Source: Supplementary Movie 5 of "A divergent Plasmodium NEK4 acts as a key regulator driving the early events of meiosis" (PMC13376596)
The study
The authors culture P. berghei zygotes, in which meiosis takes place after fertilisation while the cell turns into a motile ookinete. They use live imaging, expansion and electron microscopy, a gene knockout and omics to study the kinase NEK4 in this period.

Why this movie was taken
It is part of the live imaging of the nucleus and microtubule system in early zygotes. It shows one zygote cropped from the wider field of Supplementary Movie 4, from a line expressing EB1-GFP, with no knockout. Green is EB1-GFP; in Plasmodium, EB1 marks the microtubule lattice and the microtubule-organising centre (MTOC). Blue is Hoechst, which stains DNA and shows the nucleus. Single merged panel. The clock (mm:ss) counts from the start of observation at 2 h post-activation and runs from 00:00 to 09:00 over 55 frames, so about 10 s per frame; playback is 50x. Scale bar 5 µm.

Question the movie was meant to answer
Over several minutes, how do the nucleus and the EB1-GFP signal behave within an early zygote, and how are their positions related?

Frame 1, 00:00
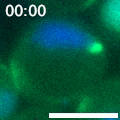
This is a newly fertilised *P. berghei* zygote, a round cell about 7 µm across, two hours after gamete activation. Its nucleus holds the combined parental genomes, and over the coming hours it replicates its DNA and goes through meiosis without dividing, while the cell grows out into a motile ookinete. *Plasmodium* has a closed nuclear division, so its MTOC works at the nuclear envelope and can organise microtubules inside the nucleus as a spindle or outside it in the cytoplasm. EB1-GFP reports that MTOC and the microtubule lattice, and Hoechst reports the DNA. The movie asks whether the two are mechanically linked: does the nucleus stay put, or does it move and change shape with the MTOC?

At the start the zygote is already polarised. EB1 is concentrated in one compact focus about 1 µm wide near the cell edge. A weaker EB1 crescent, about 2 µm long, lies across the cell and follows the zygote's own outline. It may be cortical microtubules at the future apical end, since an apical ring protein is already localised in zygotes (PMC9719560), although a touching neighbour cannot be excluded. The nucleus is not round: it lies off-centre, stretched to roughly 4 µm along the periphery, and tapers to a tip that meets the focus. That shape suggests the nucleus is tethered at the MTOC and probably under tension there. A single frame cannot show pulling, and nuclear pressing against the cortex could also flatten it. In fission yeast, meiotic nuclei are dragged by their MTOC (PMC4831013), a useful comparison for what follows. A tiny, dim Hoechst spot also lies across the cell, far from the MTOC.

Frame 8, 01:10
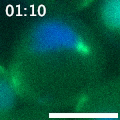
The MTOC is mobile, and the nucleus deforms with it. The EB1 focus shifts back and forth rather than drifting steadily: it swings about 0.9 µm along the cell edge between 00:10 and 00:20, makes smaller shifts until 01:00, then retreats about 0.7 µm toward the nucleus by 01:10. The nucleus extends a corner toward the focus at 00:20. By 01:10 it has shortened from about 4 to just over 3 µm, while its far end has barely moved and the neighbouring cells are nearly still, so stage drift does not explain this.

This supports the tether proposed earlier: the nucleus probably stretches under pull and recoils when force drops. The peak speed, roughly 5 µm/min, would suit microtubule motors or microtubule growth, but neither is visible here. The compact focus also becomes a short bar that changes orientation, ending roughly in line with the nuclear tip. It may be a small microtubule bundle at the MTOC, or the same structure tilting in the optical plane.

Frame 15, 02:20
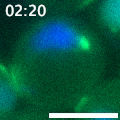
The MTOC keeps swinging back and forth, and the nearby side of the nucleus reshapes with it. The EB1 focus moves outward until 01:30, jumps about 0.7 µm along the cell edge by 01:40, is about 0.9 µm back the other way by 02:00, then reverses again, ending within roughly 0.3 µm of where it began. The nucleus tapers toward the focus at each position: it flattens and points outward at 01:40, then slopes down toward the focus at 02:00. Its far end and the neighbouring cells move much less.

This strengthens the case for a tether, although the earlier stretch-and-recoil is only part of it, since the nucleus also bends sideways. Repeated reversals suggest competing forces, probably cytoplasmic microtubules working against the cortex, but these are not resolved. EB1 remains one short bar of about 1 µm beside the DNA, with no sign of a second pole or a spindle across the nucleus. The Hoechst brightening is too quick to read as replication; focus or dye uptake is likelier.

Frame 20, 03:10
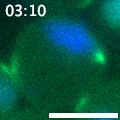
The MTOC now travels instead of swinging in place, and the whole nucleus goes with it. The EB1 focus steps about 0.7 µm along the cell periphery by 02:30, makes only small shifts until 03:00, then moves about 0.6 µm further by 03:10, for a net advance of roughly 1.5 µm. The nucleus follows in sequence: its near side bends toward the focus at 02:30 while the far end lags, then the bend straightens and the far end is drawn along by about 0.7 µm or more. By 03:10 the nucleus is about 4 µm long, aligned with the MTOC and tapered to it.

This leader-and-follower order favours pulling through the MTOC over the nucleus simply being squeezed against the cortex. The far end, nearly still earlier, is therefore not firmly anchored; its lag probably reflects drag. The neighbouring nuclei barely move. The pulling machinery remains unseen, since EB1 shows no resolved microtubules reaching from the focus to the cortex.

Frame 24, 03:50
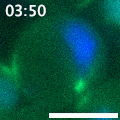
The MTOC makes its longest run so far and swings the whole nucleus behind it. The EB1 focus covers about 2.5 µm in 40 s in one general direction, turning through the cell and apparently inward from the edge. It is fastest between 03:20 and 03:30 (about 1 µm in 10 s, or 6 µm/min), slows by 03:40, then picks up again. The nucleus pivots by roughly 50°: its near side narrows into a tip that tracks the focus at every step, while the bulkier DNA turns later and the far end is drawn along by about 1.5 µm. By 03:50 the nucleus is a teardrop with a thin, dim Hoechst neck at the MTOC, as expected if force enters at one point on the envelope.

This strengthens the pulling model, since pushing from behind should not sharpen the leading tip. Faint EB1 signal beside the nucleus, trailing from the focus, may be microtubules, but it barely exceeds the cytoplasmic background. Whether motors or microtubule growth drive the run remains open.

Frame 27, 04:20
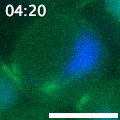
The MTOC pauses briefly, then makes its fastest run yet, and the nucleus bends into a comma behind it. From 03:50 to 04:00 the EB1 focus shifts only about 0.2 µm, back toward the DNA, and the nuclear body starts to swing into line behind it. The focus then turns, moving about 0.5 µm by 04:10 and about 1.8 µm in the next 10 s, roughly 11 µm/min. By 04:20 the near side of the nucleus has swept round into a tapered tip aimed at the MTOC, while the far end has followed by just under 1 µm.

The gap between dense DNA and focus widens from about 1 to 1.5 µm, bridged by a faint Hoechst neck, probably drawn-out nuclear envelope with little chromatin. The bulk seems to lag because the pull outpaces its drag. At 04:00 and 04:10 a faint EB1 line runs back from the focus beside the nucleus for about 2 µm, which may be microtubules on its surface. The focus is dimmer and broader at 04:20, probably from motion blur or a shift in depth rather than loss of EB1.

The run takes the MTOC toward the tiny Hoechst spot that has been moving separately along the opposite cell edge. The distance between them falls from about 3.4 µm at 04:10 to 1.5 µm at 04:20, mostly because the MTOC moves.

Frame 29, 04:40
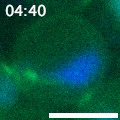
The MTOC slows as it nears the far side of the cell, and the nucleus catches up. The EB1 focus advances about 1.2 µm by 04:30 and 0.6 µm by 04:40, so its speed falls from roughly 11 to 7 and then 3 to 4 µm/min. The nucleus first kinks into an L, its near arm pointing at the MTOC, then unbends as its far end swings round by about 1 µm. The body keeps moving while the MTOC slows, as expected of a soft nucleus dragged through viscous cytoplasm, with bending stored and then released.

The gap between focus and dense DNA stays between about 1.5 and 2 µm, so the tether probably holds. A faint EB1 line trails from the focus along the nuclear neck in all three frames, making microtubules on the nuclear surface more plausible. The focus sharpens again at 04:30, supporting blur or depth over EB1 loss.

The MTOC also meets the small Hoechst body that has drifted along this side of the cell since the start, up to 6 µm away from it. By 04:30 the two are under 1 µm apart, and at 04:40 they stay together. A body that begins so far from the nucleus is probably an organelle with its own DNA, the apicoplast or mitochondrion, rather than a piece of the nucleus. Slowing near the edge would suit cortical pulling, but no microtubules are resolved ahead of the focus, where the stationary EB1 crescent on the cell edge confuses the view.

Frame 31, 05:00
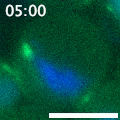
The MTOC slows at the cell edge, then turns and runs along it, and the nucleus first catches up and then bends after it. The EB1 focus moves only about 0.5 µm by 04:50, coming within about 1 µm of the stationary EB1 crescent on the cell edge, while the nucleus swings round and surges forward. The gap to dense DNA falls from about 1.5 to well under 1 µm, and the far end travels about 1.5 µm. This fits a stretched tether relaxing, with the nuclear body still being reeled in.

The focus then covers about 1.4 µm in 10 s (8 µm/min). The gap stays below about 1 µm as the near DNA is drawn into a new tip, and the far end follows by about 1 µm. The MTOC leaves the crescent behind, so if pulling drives the run, the pulling sites probably change along the cortex rather than being one fixed anchor.

EB1 brightens again into a bar that turns toward the new path, supporting depth or blur over loss. The small Hoechst body turns with the MTOC and stays within about 1 µm of it, so it is now carried along, probably attached. Microtubules ahead remain unresolved.

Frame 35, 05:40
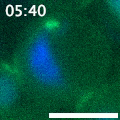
The MTOC keeps travelling along the cell edge and steers the nucleus around the bend in another lead-and-follow cycle. The EB1 focus advances about 1.2 µm by 05:10, nearly stalls until 05:20, then moves about 0.7 µm in each of the next two 10 s steps. At first the nuclear body barely responds: its tip stretches and the gap to the dense DNA widens to about 1.3 µm. From 05:20 the body pivots by roughly 40° and its far end swings in, closing the gap to about 1 µm, again as expected of a tether working against drag.

The EB1 bar turns by about 90°, staying roughly parallel to the curving edge. This suggests the MTOC is guided along the cortex, though no microtubules are resolved ahead of it. At 05:10 a faint EB1 line again trails beside the neck.

The small Hoechst body keeps within about 1 µm of the bar, on its inner side and then just ahead of it at 05:40. It rides with the MTOC at a place where the drawn-out neck does not lie, as expected of an attached organelle such as the apicoplast or mitochondrion, although Hoechst alone cannot identify it.

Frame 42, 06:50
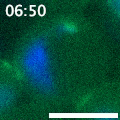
The MTOC creeps on around the cell edge, but for the first time the nuclear body does not follow. The EB1 focus covers about 1.3 µm in 70 s, mostly at 1 to 2 µm/min, and bends round with the cell outline. The dense DNA instead settles back, its far end shifting roughly 0.8 µm away from the MTOC, and the gap roughly doubles, to more than 2 µm. The nuclear tip points toward the focus at 06:30, then shortens.

Drag alone would let the nucleus catch up with so slow a leader, so the link has probably lengthened under low tension, with recoil or another force drawing the body back. A faint arc between tip and focus at 06:50 suggests the link persists, but does not prove it.

The small Hoechst body stays with the MTOC, leading until 06:40 and trailing at 06:50. It holds to the MTOC while the nucleus falls behind, so it is attached to the MTOC side of the link rather than to the chromatin. EB1 dims late, and a depth change could explain this.

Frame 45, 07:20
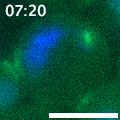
The MTOC makes a new dash along the cell edge, and the nucleus is in tow again. The EB1 focus covers about 1.2 µm between 06:50 and 07:00 (roughly 7 µm/min), then slows sharply. In that same step the tip of the dense DNA advances about 1 µm toward it and the far end follows by nearly as much. The nucleus keeps turning after the MTOC slows, pivoting by about 45° overall and bending so that its near arm points along the edge to the focus.

This dash completes a full circuit. Since leaving its first position at 02:20, the MTOC has gone once round the cell in five minutes, about 17 µm of path, and is back within roughly 0.5 µm of that place. The nucleus has been led round with it, turning by about 310°. The mean MTOC speed, 3 to 4 µm/min with dashes well above it, is of the same order as the 6 µm/min average for meiotic nuclei in fission yeast (PMC4831013).

The gap stays close to 2 µm instead of widening further. So the lag of the previous minute was probably not detachment: the link may have gone slack or lengthened, and now transmits force again at that length. A faint Hoechst bridge between tip and focus supports this without resolving its structure. The small Hoechst body moves with the MTOC but shifts to its inner side, as an attached organelle could. EB1 brightens by 07:20, favouring a depth change over loss.

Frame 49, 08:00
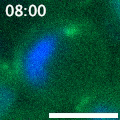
The MTOC hovers near the cell edge for 30 s, then dashes back toward the nucleus, so its travel reverses again. The EB1 focus retreats about 0.4 µm by 07:30, barely moves by 07:40 and returns by 07:50, its bar tilting. It then runs about 1.3 µm in 10 s (8 µm/min), and the bar swings round to point roughly at the nuclear tip.

The nuclear body slides away from the MTOC, its far end moving about 0.9 µm between 07:40 and 08:00, mostly before the dash. The MTOC is therefore unlikely to have pushed it. Recoil or cell shape change is more plausible, as a neighbouring nucleus shifts similarly. Even so, the gap falls from about 2.1 to 1.2 µm, so the tether has probably slackened, although depth could contribute.

The small Hoechst patch lies on the MTOC's far side at 07:40, then vanishes. This further favours a separate body such as an organelle, while its disappearance could mean detachment or loss of focus.

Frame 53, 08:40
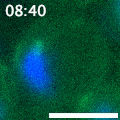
The MTOC continues back along the cell and ends up against the nucleus, which pivots and shifts as the gap between them closes. The EB1 focus travels about 2.6 µm in 40 s at 3 to 5 µm/min, more evenly than the earlier dashes. The near side of the nucleus swings with it, still tapering toward the focus until 08:20, and the body then turns to give an overall rotation of about 40°. By 08:40 the two signals overlap at the nuclear tip, as expected if the connection stays short and attached, although structures at different depths could also overlap.

The far end moves about 1 µm away from the approaching MTOC, which simple pulling at the near tip would not produce. Pivoting, recoil, or some pushing as they meet may contribute. One neighbouring nucleus barely moves while another drifts, so local cell movement is also possible.

The focus dims, probably because it leaves the focal plane. No second pole or spindle appears, and the small Hoechst patch does not reappear separately.

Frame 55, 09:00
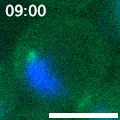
The MTOC makes one last step, then pauses against the nucleus, with the two moving almost as a unit. By 08:50 the EB1 focus has shifted about 1 µm (roughly 6 µm/min) and the nucleus has pivoted by about 20°, its far end swinging about 0.8 µm. Both then nearly stop, with the focus still touching the nuclear tip. Neighbouring nuclei move much less, so drift is unlikely. Because the nuclear body again shifts ahead of the MTOC, pushing or torque through a short, stiff link becomes more plausible, and pulling alone does not explain this phase. EB1 sharpens by 09:00, so the earlier dimming was probably a depth change.

Over nine minutes, a single mobile MTOC has swung in place, led the nucleus once round the cell, then reversed and come back about a third of a turn. The two stay coupled, the nucleus mostly following, with no spindle seen. In fission yeast, MTOC-led nuclear movement helps homologous chromosomes pair (PMC4831013). A similar role here is a guess, since this movie shows neither chromosomes nor the force generator.

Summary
In this *P. berghei* zygote, about two hours after activation, one EB1-marked MTOC probably acts as a handle on the nucleus. Force applied to the MTOC passes through a deformable link, and the soft nucleus stretches, bends and turns. From 00:00 to 02:20 the MTOC swings back and forth near the cell edge, and the adjoining nuclear tip follows it. From 02:20 to 07:20 it makes one complete circuit of the cell, about 17 µm of path, in dashes of up to about 11 µm/min (04:10 to 04:20) separated by slow spells. The nucleus trails as a teardrop, comma or L and turns by about 310°. On the way, at about 04:30, the MTOC meets a small Hoechst body that had been moving separately on the opposite side of the cell, and carries it until about 07:40. The link lengthens to about 2 µm around 06:50, then appears to transmit force again. From 07:50 the MTOC reverses for about a third of a turn, meets the nucleus by 08:40 and is nearly still against it at 09:00. No second pole or spindle appears. Microtubules pulling on the cortex are plausible but unresolved.

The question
The movie answers the descriptive question clearly for this one cell: both structures are mobile, and their positions are coupled. The nuclear tip usually faces the EB1 focus, and the nuclear body usually follows it after a delay (02:20 to 03:10, 03:10 to 03:50, 04:10 to 05:00, 06:50 to 07:20). Coupling is not rigid, because the gap varies from contact (00:00, 09:00) to about 2 µm (06:50 to 07:50), and the body moves independently or ahead of the MTOC at 05:40 to 06:50 and 07:40 to 09:00. In the wider field most nuclei also move or turn over the same nine minutes, with this one among the most mobile, so its full circuit should not be taken as typical. The mechanism is answered only partly. Leading tips favour pulling through the MTOC, and a faint EB1 line beside the nuclear neck (04:00 to 05:10) may be microtubules on the nuclear surface, but the force generator and the link are unseen, and one optical plane hides depth.

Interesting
First, the small Hoechst body is present from 00:00, 4.5 to 6 µm from the MTOC until 03:20, and is then picked up and carried within about 1 µm of it for three minutes. That history makes a nuclear extension unlikely. It is probably the apicoplast or mitochondrion: in *P. falciparum* blood stages both organelles associate with the outer part of the MTOC during cytokinesis (PMC10727503). Confidence is high that it is a separate body, moderate that it is attached, and low for which organelle. Apicoplast and mitochondrial markers, imaged in 3D, would distinguish them.

Second, a stationary EB1 crescent about 2 µm long sits on the zygote's edge while the MTOC circles past it. A NEK4-GFP zygote from the same study shows a similar cortical crescent. It may be cortical microtubules of the developing apical end, where ring protein APR2 is present throughout zygote-to-ookinete development (PMC9719560). Confidence is moderate that it belongs to this cell and low for its identity. Co-imaging EB1 with an apical ring marker would test it.

Third, the MTOC alternates dashes with pauses and follows the cell edge for much of its path, as if cortical pulling sites engage and release, while the nuclear body keeps moving after it slows and late on moves ahead of it. I am confident of the motion but not of its cause, and confidence in late pushing is low. Microtubule depolymerisation, dynein inhibition or knockdown, and laser cutting ahead of or behind the focus would test it. Recoil away from a cut made ahead would indicate pulling. Fast volumetric imaging with envelope, centromere and telomere markers would show what stretches, and whether chromosomes are moved as in fission yeast meiosis.

